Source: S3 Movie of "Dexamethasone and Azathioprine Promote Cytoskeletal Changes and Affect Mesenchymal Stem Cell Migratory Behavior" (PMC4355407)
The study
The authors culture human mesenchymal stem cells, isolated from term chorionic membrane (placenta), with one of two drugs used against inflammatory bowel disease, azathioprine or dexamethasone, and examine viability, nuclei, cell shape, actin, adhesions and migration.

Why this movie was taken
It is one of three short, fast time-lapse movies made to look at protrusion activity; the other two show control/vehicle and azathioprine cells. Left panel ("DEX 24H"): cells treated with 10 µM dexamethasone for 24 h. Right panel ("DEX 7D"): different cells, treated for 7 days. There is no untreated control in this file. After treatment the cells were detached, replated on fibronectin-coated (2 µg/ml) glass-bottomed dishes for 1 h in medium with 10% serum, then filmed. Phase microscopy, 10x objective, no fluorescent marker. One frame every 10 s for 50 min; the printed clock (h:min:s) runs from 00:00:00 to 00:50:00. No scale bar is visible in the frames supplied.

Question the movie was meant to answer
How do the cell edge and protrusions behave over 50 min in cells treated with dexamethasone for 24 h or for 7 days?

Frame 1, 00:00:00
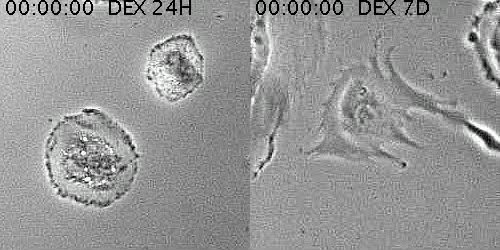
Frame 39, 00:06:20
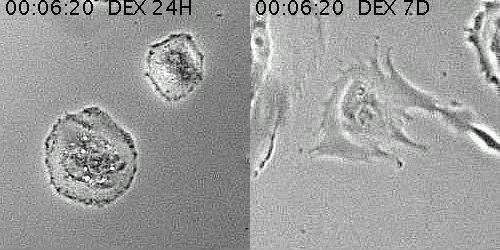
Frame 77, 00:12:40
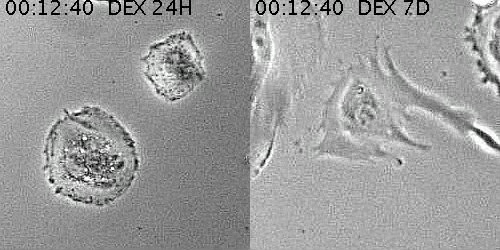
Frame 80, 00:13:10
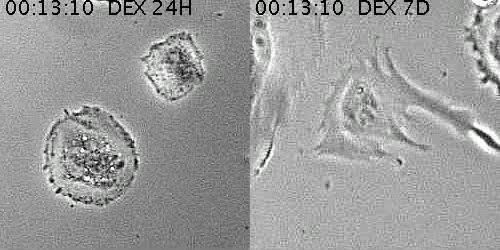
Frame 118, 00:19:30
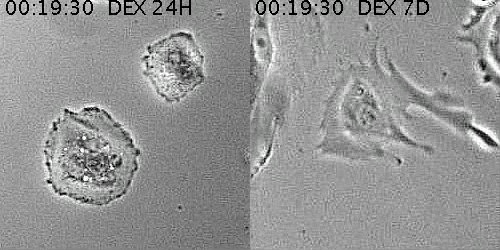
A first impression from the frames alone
The new side branch grows out where a short projection and a fixed dark spot had been. Seen: at 00:00:00 the arm carries a short thin projection with a darker end on its upper side. By about 00:04 only a dark spot remains there, and it stays put until about 00:11:20. It is lost from view as the arm widens, by about 00:12:40. From about 00:15 the side branch emerges from the adjacent shaft and covers the same spot. The notes do not mention this history. Inference: the withdrawn projection may have left adhesive membrane or old adhesion sites that favour renewed protrusion there, so the branch would be a regrowth and not random. Coincidence with a speck of debris remains possible.

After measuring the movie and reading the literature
Cell arm regrows beside a vanished spot
In one steroid-treated stem cell, a new side branch grew from about where an old thin thread had joined the arm, but the thread's end spot had vanished minutes earlier, and this single event cannot show that the old site guided the branch.

The tests that would settle the cause, labels for membrane and adhesion and a rate over many cells, cannot be run here. What follows is one event in one cell.

The first reader noticed that, in the 7-day dexamethasone panel, a side branch appears on the long arm of the central cell near a former thin projection and a dark spot, and proposed that the withdrawn projection favoured regrowth.

The spot is real. For about 12 minutes it stays within about 1.6 pixels while a fixed speck holds within a quarter pixel. Early on a faint thread runs to it from the arm; the thread is lost by about 4 min. The spot darkens while the reference shows no such trend. This favours the rounded end of a thinning cell thread, but debris is not excluded.

The history differs from the one described. The spot fades in place at 11:40-12:30 as the bright halo of the widening arm arrives. The halo does not hide it: adding the spot back into later frames would leave it plainly visible. The branch appears first at about 15:50, 10-18 pixels nearer the cell body, from a flank that was already advancing before the spot was lost. The spot's place is lastingly covered only from 18:20, and the branch centre runs 4-5 pixels above it.

Two measurements go the other way. The branch begins within about 4-8 pixels of the old thread's root and follows nearly its direction. Its advance is also locally quick at the spot, although an equal step occurs farther on where no spot lay.

Comparisons are few. Of four lateral outgrowths I identified, three had no spot visible beforehand. Of three spots or dots beside this cell, one was followed by outgrowth; adding a blob in an azathioprine cell whose place was re-covered makes two of four. The two main control-movie cells showed no such event in sampled frames.

The passages and figures I examined report unstable protrusions after 7 days of dexamethasone but not this history. The nearest paper opened shows lamellipodia overrunning older filopodial adhesions; respreading along retraction fibres and attraction to footprints are also published. The best reading is ordinary remodelling of an unstable arm near an old thread's root. Guidance by a hidden adhesive trace remains possible and untested.

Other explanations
1. Trace-guided regrowth (the reader's idea; about 18%). For: branch begins close to the thread's root, follows its direction and later overlaps the spot; a locally quick step at x 448-456; in S2 a blob site is re-covered. Against: the spot was gone about 6 min before lasting branch cover; widening came first; the axis is 4-5 px off; an equal quick step occurs away from the spot. Of 3 spots or dots beside this cell, 1 was followed by outgrowth; the left dot (150, 300) and the dot-ended projection (164,403) to (158,396) were not in 50 min. Counting the S2 blob, 2 of 4. Whether the left dot is a residue or debris is unknown. These counts are too few either way.
2. Debris touching the arm, then detached (about 15%). For: loose debris passes repeatedly and fixed specks lie on the dish. Against: strand running to it and rising contrast unlike the reference.
3. Compression, drift or focus artefact (under 2% for the spot). Against: about 70 successive frames, stable reference. The first 8 frames' shape could be affected.
4. Spot hidden by halo: rejected by the template test for frames 77-101, assuming contrasts add.

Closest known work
Nearest: PMC4167701 (opened): spreading rat fibroblasts; filopodial beta3-integrin shaft adhesions elongate when overrun by an advancing lamellipodium and mature with protrusion-retraction cycles. Same: an edge advancing along an older thin projection. Differs: labelled adhesions still present, many events. Left as new: only that here the visible thread and spot were gone before regrowth, in one unlabelled cell.
PMC7614879 (opened): daughter cells respread along retraction fibres. Differs: mitosis.
PMC8257581 (opened): MDCK footprints attract later migration. Differs: whole-cell scale, deposited matrix, longer times.
PMC10920918 (opened): retraction fibres are alphaVbeta5 adhesions; adhesion types interconvert. Differs: no branch siting.
PMC10397319 (abstract opening in search only): migrasomes form on retraction fibres; an untested identity for a round end spot.

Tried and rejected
Stage drift: rejected by the reference speck. Halo hiding the spot: rejected by adding the spot back. Branch starting at the spot: rejected, starts 10-18 px away, though near the thread's root. Speed change at the spot: a locally quick step exists but an equal one occurs elsewhere, so undecided. Automatic dark-spot detection also picked up cell edges and its S1/S2 output was cut off; used only to find candidates, no chance rate. Dark-front column in a check was saturated and unused. S10 too slow.

